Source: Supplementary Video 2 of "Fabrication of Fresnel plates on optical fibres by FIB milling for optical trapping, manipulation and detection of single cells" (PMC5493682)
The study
The authors mill ring-patterned Fresnel plates, which focus light, onto the tips of optical fibres, and test whether the 980 nm laser light leaving such a tip can act as optical tweezers on 8 µm plastic (PMMA) beads and yeast cells.

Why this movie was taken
It is the yeast test, using a four-ring-zone phase plate (FPP-1). The fibre is tilted at 45°, immersed in the sample close to a glass slide, and can be moved by a motorized micromanipulator. The view is through an inverted microscope with a colour camera; no fluorescent marker is described. The small bodies are yeast (species not given; average diameter 4 to 5 µm). The large, defocused structure at the left is the fibre, which lies in a different plane from the cells, so overlap in the image need not mean contact. Single panel; no clock, scale bar or laser on/off label is visible in the frames supplied. Timing is not stated; many frames are repeats.

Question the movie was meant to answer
Do individual yeast cells change position in the xy plane when the fibre probe is used near them, and how controllable is any such movement?

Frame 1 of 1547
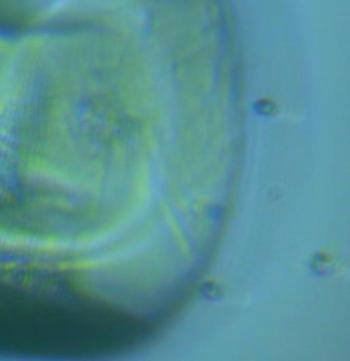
Yeast are walled, single-celled fungi with no flagella or crawling machinery, so a cell in still liquid moves only by Brownian jitter, settling or flow. That passivity makes them good test bodies for optical tweezers. The wall and the protein-rich cytoplasm inside it refract light more strongly than the medium, which supplies the unstained contrast here. The same index difference lets a steep light gradient draw a cell toward the focus, while scattering pushes it along the beam. At 980 nm, cell pigments generally absorb little, although water absorbs some and can warm. The experiment asks whether light from the fibre can shift and hold individual cells against drag, and perhaps against adhesion to the glass.

At this moment three separate, compact cells lie beside the fibre: two near its projected edge and one farther out in the medium. Their rounded outlines and refractile interiors suggest intact walls, but do not establish viability, and no bud can be resolved. A much fainter, ringed spot between them lacks a cell's refractile interior and is more likely debris or a blemish in the light path, and a dark spot within the fibre's outline may be another cell. None can be called trapped: one frame shows neither motion nor whether the laser is on, so these positions serve as the baseline.

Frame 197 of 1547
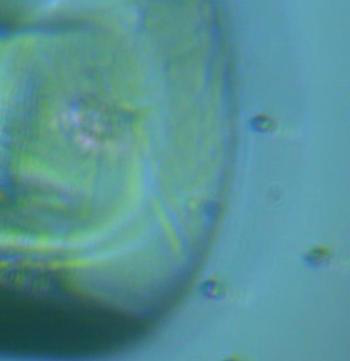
The cell nearest the upper part of the fibre edge has probably been drawn into an optical trap. A bright patch appears inside the fibre between frames 52 and 58, probably 980 nm light reaching the camera. Starting with it and mostly by frame 67, with the fibre still, this cell shifts by somewhat over half its diameter along the edge, then nearly stops. Brownian jitter would not give a directed step and plateau like this; a cell sliding down a light gradient to a point where optical forces and drag balance would.

When the fibre shifts outward by frame 164 and back by frame 197, the cell goes roughly with it, while the lower near cell moves only slightly. That argues against general drift and suggests holding, although fluid dragged by the fibre could contribute. The faint spot does not move at all, so it is probably fixed debris or a blemish and cannot report flow. The lower near cell is probably outside the beam's reach or stuck to the glass. The outer cell creeps by about a quarter diameter, mainly parallel to the fibre edge and toward the level of the trapped cell, and another body appears at the lower border; weak optical pull or warming-driven flow could explain the creep.

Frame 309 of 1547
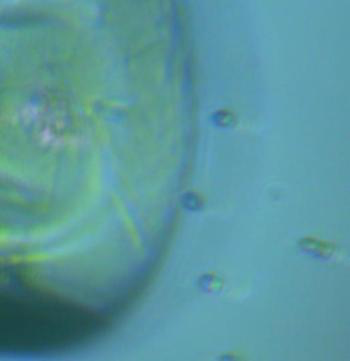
The held yeast cell is now being towed, which strengthens the trapping interpretation. As the fibre withdraws steadily, this cell follows for about one and a half diameters, keeping a nearly constant distance from the edge. The lower near cell shifts only about a quarter of a diameter, and along the edge rather than with the fibre, so bulk drift cannot explain the towing. Since the bright patch persists, the light probably remains on, with the optical force keeping pace with viscous drag at this speed.

The dark spot is indeed a cell, exposed as the edge passes over it. It follows only about half to two-thirds as far, so it is not firmly held; fluid dragged by the fibre or weak optical pull could be responsible, and entrainment may also help move the trapped cell.

The outer body, earlier counted as one compact cell, now shows two lobes, and it drifts by about a third of a diameter in the same direction as the lower near cell. A budded cell or attached pair has probably rotated into the image plane, through flow or optical torque; the change looks more like reorientation than growth.

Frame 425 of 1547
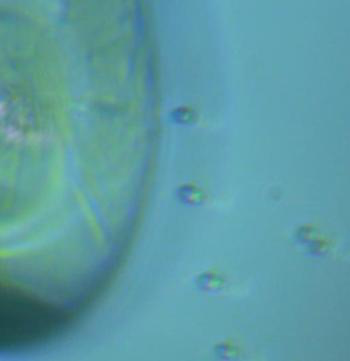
The trap is now carrying one yeast cell selectively. As the fibre keeps withdrawing, the upper cell follows for roughly another one and a half diameters at a nearly constant distance from the edge, so optical force still appears to balance drag. The cell uncovered earlier stops following, although it starts closer to the edge. That weakens fluid entrainment as the main cause of the upper cell's motion and suggests a small trapping region. Adhesion of the upper cell to the fibre is not excluded; its release when the light goes off would be the better test.

The left-behind cell drifts about a quarter diameter toward the trapped one, and the cell at the lower border shifts in the same direction by a similar amount. Weak convection could explain both, with the almost motionless lower near cell probably stuck to the glass. The two-lobed body turns further without obvious enlargement, supporting reorientation of a budded cell or pair over growth.

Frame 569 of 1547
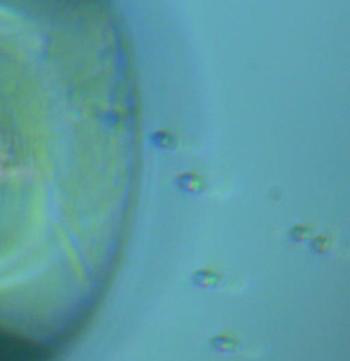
The trap now steers its yeast cell along a second axis. The cell first follows the withdrawing fibre by about two-thirds of a diameter, then rests when the fibre pauses. When the fibre slides along its own edge direction after frame 521, mostly after 545, the cell makes a matching step of nearly one diameter. It lags by roughly a third of a diameter, as expected if drag displaces a cell within a compliant trap; rigid attachment to the fibre fits this less well, though a loose tether remains possible.

The left-behind cell drifts steadily the opposite way, toward the trapped one, so fluid dragged by the fibre cannot explain both motions. Slow convection or weak optical attraction could. The lower near cell creeps slightly too, making firm adhesion less certain.

A darkening body under the fibre's outline stays nearly put as the fibre moves, so it is probably another cell. The outer pair's lobes look farther apart, through further rotation or partial separation.

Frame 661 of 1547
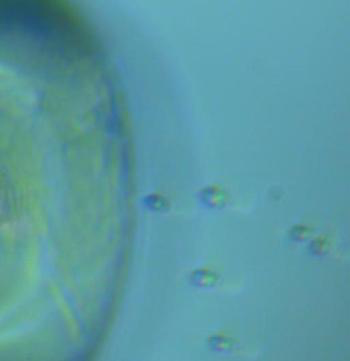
The trap now carries its yeast cell past a neighbour without taking that neighbour along. As the fibre slides along its edge direction, the held cell follows by about two and a half diameters. It keeps moving slightly after the fibre slows around frame 630, recovering most of its earlier lag, then nearly settles. This fits a compliant optical trap pulling the cell back toward equilibrium as drag falls, although an elastic tether could look similar.

The left-behind cell reverses its earlier drift and moves about one diameter outward and along the fibre's travel, fastest before frame 615. The two cells stay clearly separated in the image, so direct pushing is unlikely. Radiation pressure from the sweeping beam or fluid displaced by the fibre and its held cell could move it. The reversal weakens steady attraction as the explanation for its previous drift.

The lower near cell, the lowest cell and the outer pair hardly move, arguing against bulk flow. The pair's lobes show no further separation.

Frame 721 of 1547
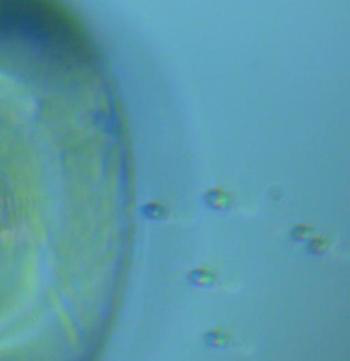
The trap holds its yeast cell through a pause and then begins carrying it again. While the fibre is nearly still, the cell creeps by only a small fraction of its diameter in the earlier direction of travel. Between frames 711 and 721 the fibre starts sliding the same way and the cell steps with it, bringing its total shift to about a third of a diameter. Such tight confinement at rest and prompt following fit optical holding, though a tether remains possible.

The left-behind cell drifts outward by about a fifth of a diameter, mostly while the fibre is paused, so fluid displaced by fibre movement cannot be the whole cause. Weak radiation pressure or slow convection could be. The cell at the lower border drifts inward and toward the held cell by a similar amount; these opposed drifts rule out uniform drift of the medium, but not local recirculation.

The outer pair's lobes now look slightly closer, which favours rotation over the partial separation suggested earlier.

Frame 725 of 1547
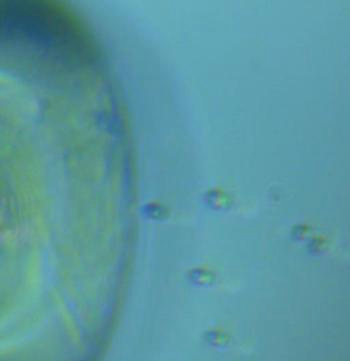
The held yeast cell briefly fails to keep up with the fibre. Over these four frames the fibre moves outward by roughly a sixth of a cell diameter, yet the cell stays almost where it was, so the gap between them narrows slightly. A cell fixed rigidly to the fibre should have moved by the same amount, so this modestly favours compliant optical holding, with viscous drag delaying the cell. The outward motion also probably runs partly along the tilted beam, where an optical trap is generally weaker than across it. A slack tether, or a cell no longer held, would look the same over so short an interval; whether the cell catches up will help decide.

The neighbouring cells, the faint body and the outer pair show no clear displacement, so this small fibre movement does not visibly drag or push cells through the fluid. It also shows that the prompt following just before does not hold for every fibre movement.

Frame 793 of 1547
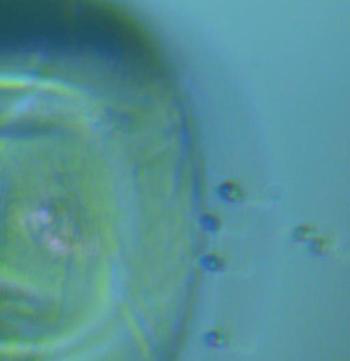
The held yeast cell has caught up and is carried outward with the advancing fibre. Until frame 790 it keeps a nearly constant distance from the edge over almost two diameters, lagging for a while after the fibre jumps about half a diameter near frame 740 and then recovering. The fibre next jumps outward by 0.8 diameter within about three frames, and the cell moves only a quarter, so the gap closes at once and the cell ends almost at the projected edge. Recovery after one fast step and lag in the next fit soft holding better than rigid attachment, and make outright loss less likely than it seemed. Outward motion is weaker trapping evidence than the earlier towing, because an advancing fibre can also push cells through displaced fluid or forward scattering.

The neighbours respond differently. The left-behind cell moves outward and away from the held cell by over half a diameter, as displaced fluid or scattering could cause. The lower near cell shifts outward and toward the held cell by nearly three-quarters of a diameter, so it is not firmly stuck; it may be feeling the gradient or local inflow. The lowest cell and outer pair stay put, so the disturbance is local. The body under the fibre barely moves as the fibre passes over it, supporting a separate cell.

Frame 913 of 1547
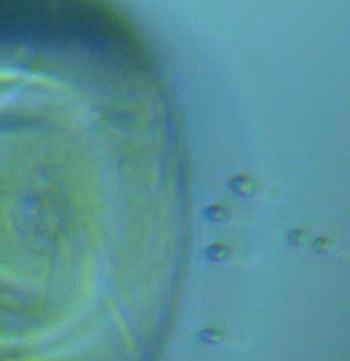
The yeast now appear to be out of the light: the bright patch in the fibre persists to frame 862 and is gone by 868, so the laser has probably been switched off. The held cell first steps outward by about 0.6 diameter with the fibre almost still, as expected if it is relaxing from its earlier lag toward a compliant trap's equilibrium. It then follows a short withdrawal and sideways shift by 853. The lower near cell makes the same sideways shift, so it may also be feeling the beam, or both cells ride displaced fluid.

After the light goes, slight further fibre movement leaves the held cell behind, which hints at release, but the movement is too small to exclude a slack tether. The left-behind cell gives a cleaner test. With the fibre motionless from about frame 844, it keeps drifting outward until 862, then stops within about six frames of the patch going while the fibre still does not move. Its drift therefore probably depended on the light, through scattering or warming-driven flow, rather than on fibre motion or background drift.

The outer pair's centres are now about 1.3 times as far apart as when the bodies touched. Rotation alone cannot carry joined bodies beyond contact, so they are probably two loosely associated cells that have separated slightly.

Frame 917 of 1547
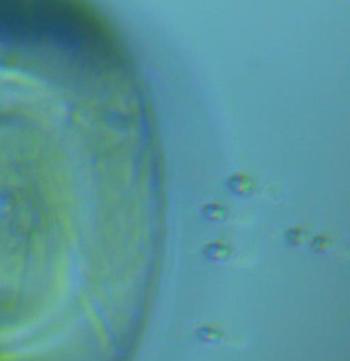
The once-held yeast cell has been let go. The fibre withdraws by about one cell diameter in an abrupt step that is essentially complete by frame 915, and the cell stays behind, shifting only about a tenth of its diameter. With the bright patch already gone, this fits a cell whose optical restoring force has vanished, and it confirms the release only hinted at before. Rigid attachment to the fibre is now ruled out and a short tether is unlikely. The withdrawal is faster than the earlier towing, so drag could have pulled the cell from a weak trap even with light on.

All the free cells and the outer pair shift slightly inward, by roughly a twentieth to a seventh of a diameter, as weak inflow behind the retreating fibre would cause; the static faint spot does not move with them. Since this quick withdrawal carries no cell along, fluid entrainment alone becomes a poor explanation for the earlier selective towing. The body under the fibre also stays nearly put, strengthening its reading as a separate cell.

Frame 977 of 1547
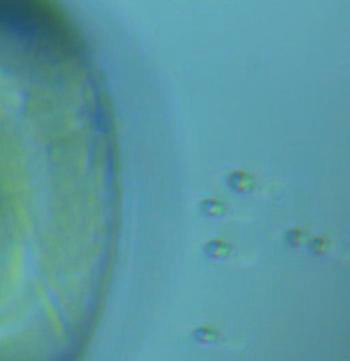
The released yeast cell stays close to where the light left it, as expected of a walled, non-motile cell once no optical force acts on it. The fibre withdraws by another one and two-thirds cell diameters, nearly all before frame 937, then stops. The once-held cell shifts only about a fifth of its diameter, mostly along the edge rather than with the fibre. The bright patch is still absent as the fibre backs away, but its place in the fibre then passes largely out of view, so continued darkness is inferred. The gap between cell and fibre now far exceeds any at which the cell was towed, so a tether becomes very unlikely. This retreat is faster than the towing, however, so it is not a speed-matched test of light on against light off.

The neighbours, the lowest cell and the outer pair shift in differing directions by no more than about a fifth of a diameter, which Brownian jitter or weak local flow could explain; no common drift is evident.

The dark body under the fibre shifts inward about half as far as the fibre, so my reading that it stays put is weakened. Entrainment close to the glass, or refraction through the moving fibre, could cause this, and debris is also possible.

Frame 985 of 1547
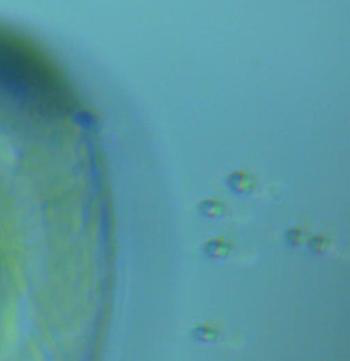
The free yeast cells stay put while the fibre slides along its own edge by about two cell diameters, most of it in one abrupt step by frame 978. The once-held cell, its neighbours and the outer pair shift by less than about a tenth of a diameter. The light is presumably still off, since the bright patch went out well before the retreat, but its place in the fibre now lies outside the view. This adds a sideways control to the earlier retreats: moving the fibre along the axis once used to steer the held cell no longer carries any cell. It is an imperfect comparison, because the fibre now lies several diameters away and moves faster, so neither fluid drag nor optical pull is tested at the original spacing.

The dark body under the fibre becomes a compact, rounded spot that keeps its place along the edge as the fibre's own streaks slide past. That strengthens the separate-body reading, probably a cell, though debris is possible. It does shift inward by about half a diameter, through local fluid displacement or changed refraction through the fibre.

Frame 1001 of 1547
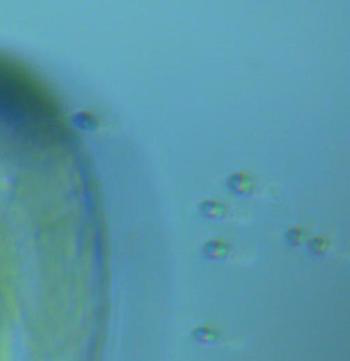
The dark body at the fibre's edge can now be read as a yeast cell that is neither carried by the fibre nor attached to it. The fibre creeps at first, then after frame 996 makes a quicker slide, for a total of about one to one and a third cell diameters along its edge and about a quarter of a diameter inward. The body does not move detectably. As the fibre clears it, a rounded outline and refractile interior like those of the other yeast appear, so debris is now less likely. Its earlier inward shifts probably came from refraction through the fibre or brief local flow rather than attachment.

The light is presumed still off, because the part of the fibre that shows the bright patch is out of view. If so, this is a closer-range control than the last one: even a cell beside the probe is not dragged along, although adhesion to the glass could also hold it there. The once-held cell, its neighbours and the outer pair move by no more than about a tenth of a diameter, consistent with passive cells in nearly still fluid.

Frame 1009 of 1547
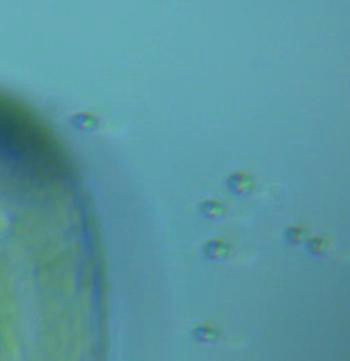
The newly uncovered cell behaves as a passive, walled yeast that the fibre slides past without carrying. The fibre moves about one and a half cell diameters along its edge, fastest between frames 1002 and 1005, while the cell stays in place to within a small fraction of its diameter. As the fibre clears it, its interior changes from uniformly dark to bright and refractile like its neighbours'. A change this fast, matched to the fibre's passage, is almost certainly loss of shading rather than a change in the cytoplasm, so its earlier darkness says nothing about pigment or cell health. The cell reading is now firm, though viability is still unknown.

The once-held cell, its neighbours and the outer pair stay put. The part of the fibre that shows the bright patch is still out of view, so the light is only presumed off. On that reading this repeats the close-range control at a quicker pace: fibre motion alone moves no cell visibly here, although adhesion to the glass could help hold the nearest one.

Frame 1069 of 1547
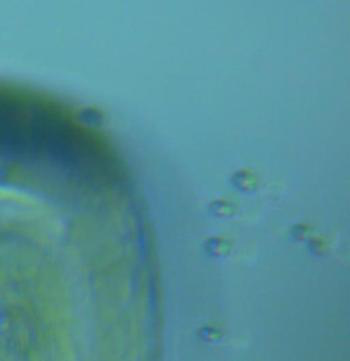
The yeast now give a probable dark control for an advancing fibre: it pushes them only slightly. The fibre stays nearly still until frame 1059, then moves outward by about two cell diameters by frame 1069. This brings the patch's place in the fibre back into view, without the patch, so the light is off at the end of the push. The cell at its edge shifts outward by only about a fifth of a diameter in that step, while the more distant cells shift less, as displaced fluid would do. This weakens fluid pushing as the main cause of the held cell's earlier two-diameter outward run, although here the cell lies off to the side and the fibre moves faster. The edge cell darkens again as the fibre's outline covers it, which is shading rather than a cellular change.

While the fibre is still, the once-held cell, now the middle of the nearby trio, drifts slowly outward by about a fifth of a diameter, and the outer pair's gap narrows until the bodies seem to touch. Laser light cannot be checked during that wait, but with the light presumed off, Brownian motion or weak flow probably suffices. The pair's changing spacing therefore need not involve optical torque, though rotation and true approach remain indistinguishable.

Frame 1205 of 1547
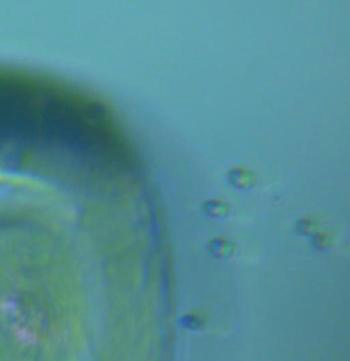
The lowest yeast cell is now being drawn toward the fibre, probably because the light is back on. The bright patch reappears between frames 1132 and 1138. This cell barely moves before then, but afterwards it travels nearly one diameter inward and along the fibre, fastest between 1137 and 1160. It ends close to the projected edge. Because the fibre is still during the fast phase, towing cannot explain the step; forward scattering would probably push the cell outward, so a gradient force fits better. Warming-driven inflow remains possible, but the once-held group shifts by no more than about a quarter diameter, in differing directions.

Between 1182 and 1205 the cell moves slightly along the fibre as the fibre slides that way, an early hint of holding rather than proof. It looks darker and less refractile as it nears the edge. Shading by the fibre probably suffices, since the first cell kept its dark look when its light went off, although a change in depth is possible.

The shaded edge cell shifts about a quarter to a third of a diameter, partly before the light returns, so displaced fluid probably contributes. The outer pair drifts slightly outward, its bodies still close together.

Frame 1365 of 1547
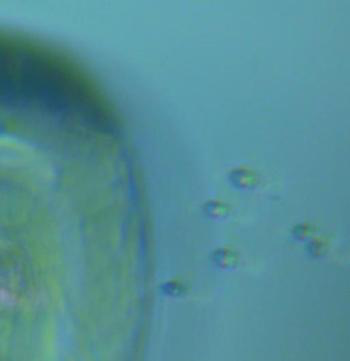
The light now holds and steers a second yeast cell along both axes. The lowest cell first steps with the fibre by about two-thirds of a diameter along its edge, rests while the fibre pauses, follows a withdrawal by about a full diameter between frames 1258 and 1312, then follows another slide by 1365. It stays close beside the edge, but lags by over a third of a diameter in the last slide, as drag would cause in a compliant trap. This turns the earlier hint of holding into good evidence, supported by the bright patch still visible at the end, although this cell's release has yet to be seen.

The nearest cell of the once-held group drifts nearly half a diameter toward the towed cell, against the fibre's slides, and the outer pair drifts slightly the same way. Fluid dragged by the fibre therefore cannot explain the towing; weak convection could drive these drifts. The shaded edge cell is not carried, again showing selectivity.

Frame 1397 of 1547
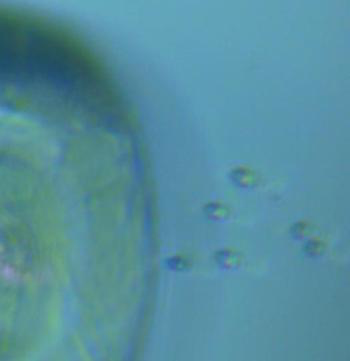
The trap carries the second yeast cell steadily and brings it alongside a free neighbour. As the fibre slides along its own edge, this cell travels just over one diameter with it and follows a small outward shift of about a quarter diameter, keeping a nearly constant distance from the edge. Its earlier lag seems neither to grow nor to recover, as expected when the cell sits off-centre in a compliant trap, where the restoring force just balances drag. A cell slipping out would fall progressively behind. The bright patch persists, but a tether would look similar, so release in the dark remains the missing test.

The nearest free cell, now about two diameters away between centres, reverses its earlier approach and moves outward by roughly a seventh of a diameter, mostly after frame 1386. Fluid displaced by the passing cell, or weak scattering, could cause so small a shift. The other free cells and the outer pair move by only about a tenth of a diameter, so control remains selective.

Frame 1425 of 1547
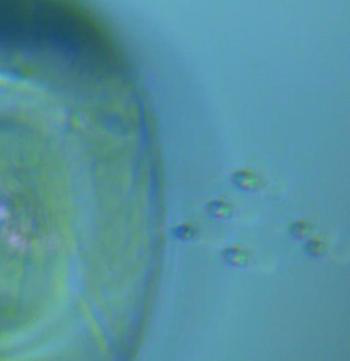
The trap steers the second yeast cell into the gap between two free neighbours, taking neither along. The cell moves steadily by about one and a quarter diameters along the fibre's edge and a quarter outward, while the fibre slides slightly farther. It trails by only a small fraction of a diameter, so optical force probably still balances drag at this speed, and the bright patch persists. A tether is still untested for this cell.

The neighbour that lay directly outward of the held cell drifts steadily away by about a third of a diameter, continuing its earlier outward shift. The other two free cells move outward by less than a fifth, and the outer pair barely moves. Forward scattering along the beam fits this pattern, although fluid displaced by the advancing fibre could too.

The shaded cell under the fibre becomes clearer as the dark rim passes and keeps its place, so this slide does not carry it either.

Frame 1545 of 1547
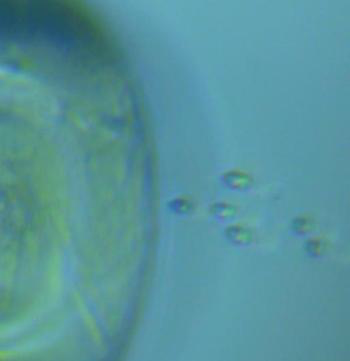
The trap delivers its second yeast cell beside a neighbour, and then the light probably goes off. The held cell follows the fibre about one diameter along the edge, mostly by frame 1445. It creeps slightly farther while the fibre pauses, as a compliant trap recovering its lag would allow, then follows a quarter-diameter withdrawal by 1485. The bright patch vanishes between 1498 and 1501 with the fibre still, and the cell stays put. In the last frames, after about 1530, the fibre slides back along its edge by about a quarter diameter and the cell does not follow. This is a first sign of release, though too small to exclude a slack tether.

The free cell the held one has just passed travels steadily by almost one diameter toward the beam's apparent line, even during the pause, but it nearly stops by 1489, before the light goes. Fluid dragged by the fibre fits this poorly; a weak gradient force or warming-driven inflow carrying it to a resting place fits better. The upper neighbour creeps inward by about a quarter diameter and stops as the patch goes, with the fibre still, so its creep probably depends on the light. The middle neighbour hardly moves, so even at its best the control is not perfectly selective.

The outer pair parts to about one and a half times its touching distance by 1477 before narrowing slightly, too far for bodies joined at a bud neck.

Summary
Yeast here are passive, walled, refractile cells, so light gradients, scattering and flow can move them against drag. The movie gives no time scale. The first cell steps to a holding position as the bright patch, probably laser light, appears with the fibre still (frames 52–67). It follows the fibre as it withdraws (197–569), slides along its own edge (mostly 545–661) and advances (725–793). It lags in fast steps and catches up, as in a compliant trap. The patch is gone by 868, and when the fibre withdraws the cell stays behind (913–977). Further fibre movements, probably in the dark, shift cells only slightly through 1069, although the patch's place in the fibre is out of view from about 937 to 1060. The patch returns between 1132 and 1138. A second cell is then drawn in while the fibre is still (1138–1160), steered along both axes, and left beside three free neighbours. The patch vanishes by 1501, and the cell stays put through 1545. Optical trapping explains this sequence best, although displaced fluid and warming-driven flow probably add smaller movements.

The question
Yes: individual yeast change position in xy near the probe, and two are rearranged in turn. The movie shows this clearly, and shows controllability partly. Each cell is carried over several diameters along two axes (197–661; 1205–1485), while most neighbours move much less. Release of the first cell (913–977) argues strongly against attachment, and the sideways slides that carry no cell (977–1009) argue against simple dragging by the fibre. Control is imperfect: cells lag, and one neighbour moves almost a diameter unbidden (1425–1489). The second cell's release is tested only by a quarter-diameter fibre slide that it does not follow (1530–1545). Laser state is only inferred and partly unseen, dark controls are not matched for speed and distance, and force and depth are unmeasured.

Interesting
First, some free neighbours drift only while the light is on. With the fibre motionless, one drifts outward until the patch goes and stops within about six frames (844–868); the upper neighbour's slower creep also stops at the second switch-off (by 1504). The largest unbidden drift ended before the light did, so it is not a clean case. Scattering, a weak gradient or warming-driven flow could reach beyond the trap; fibre-delivered light has driven convection that attracts particles over long ranges in other work (PMC5662569). Confidence is moderate. Flow tracers with a stationary fibre, varied power and a less water-absorbed wavelength would separate these.

Second, the outer body resolves into two lobes by 309, shows a gap by 913, seems to touch at 1069 and parts to about one and a half times its touching distance by 1477. Rotation can only shorten projected spacing, so these are probably two loosely associated cells rather than a mother with a firmly joined bud. Confidence is fairly high for separation at that point, low for their earlier state. Wall staining and three-dimensional imaging would show any former neck.

Third, held cells look darker and less refractile than distant neighbours, but this is probably shading by the fibre rather than trapping at another depth. The first cell's look does not change when the light goes with the fibre in place (862–912), a free cell at the same spacing looks equally dark, and the first cell brightens only once the fibre retreats (after 916). Confidence is moderate, because brightness is an indirect guide to depth; focus stacks would settle it.

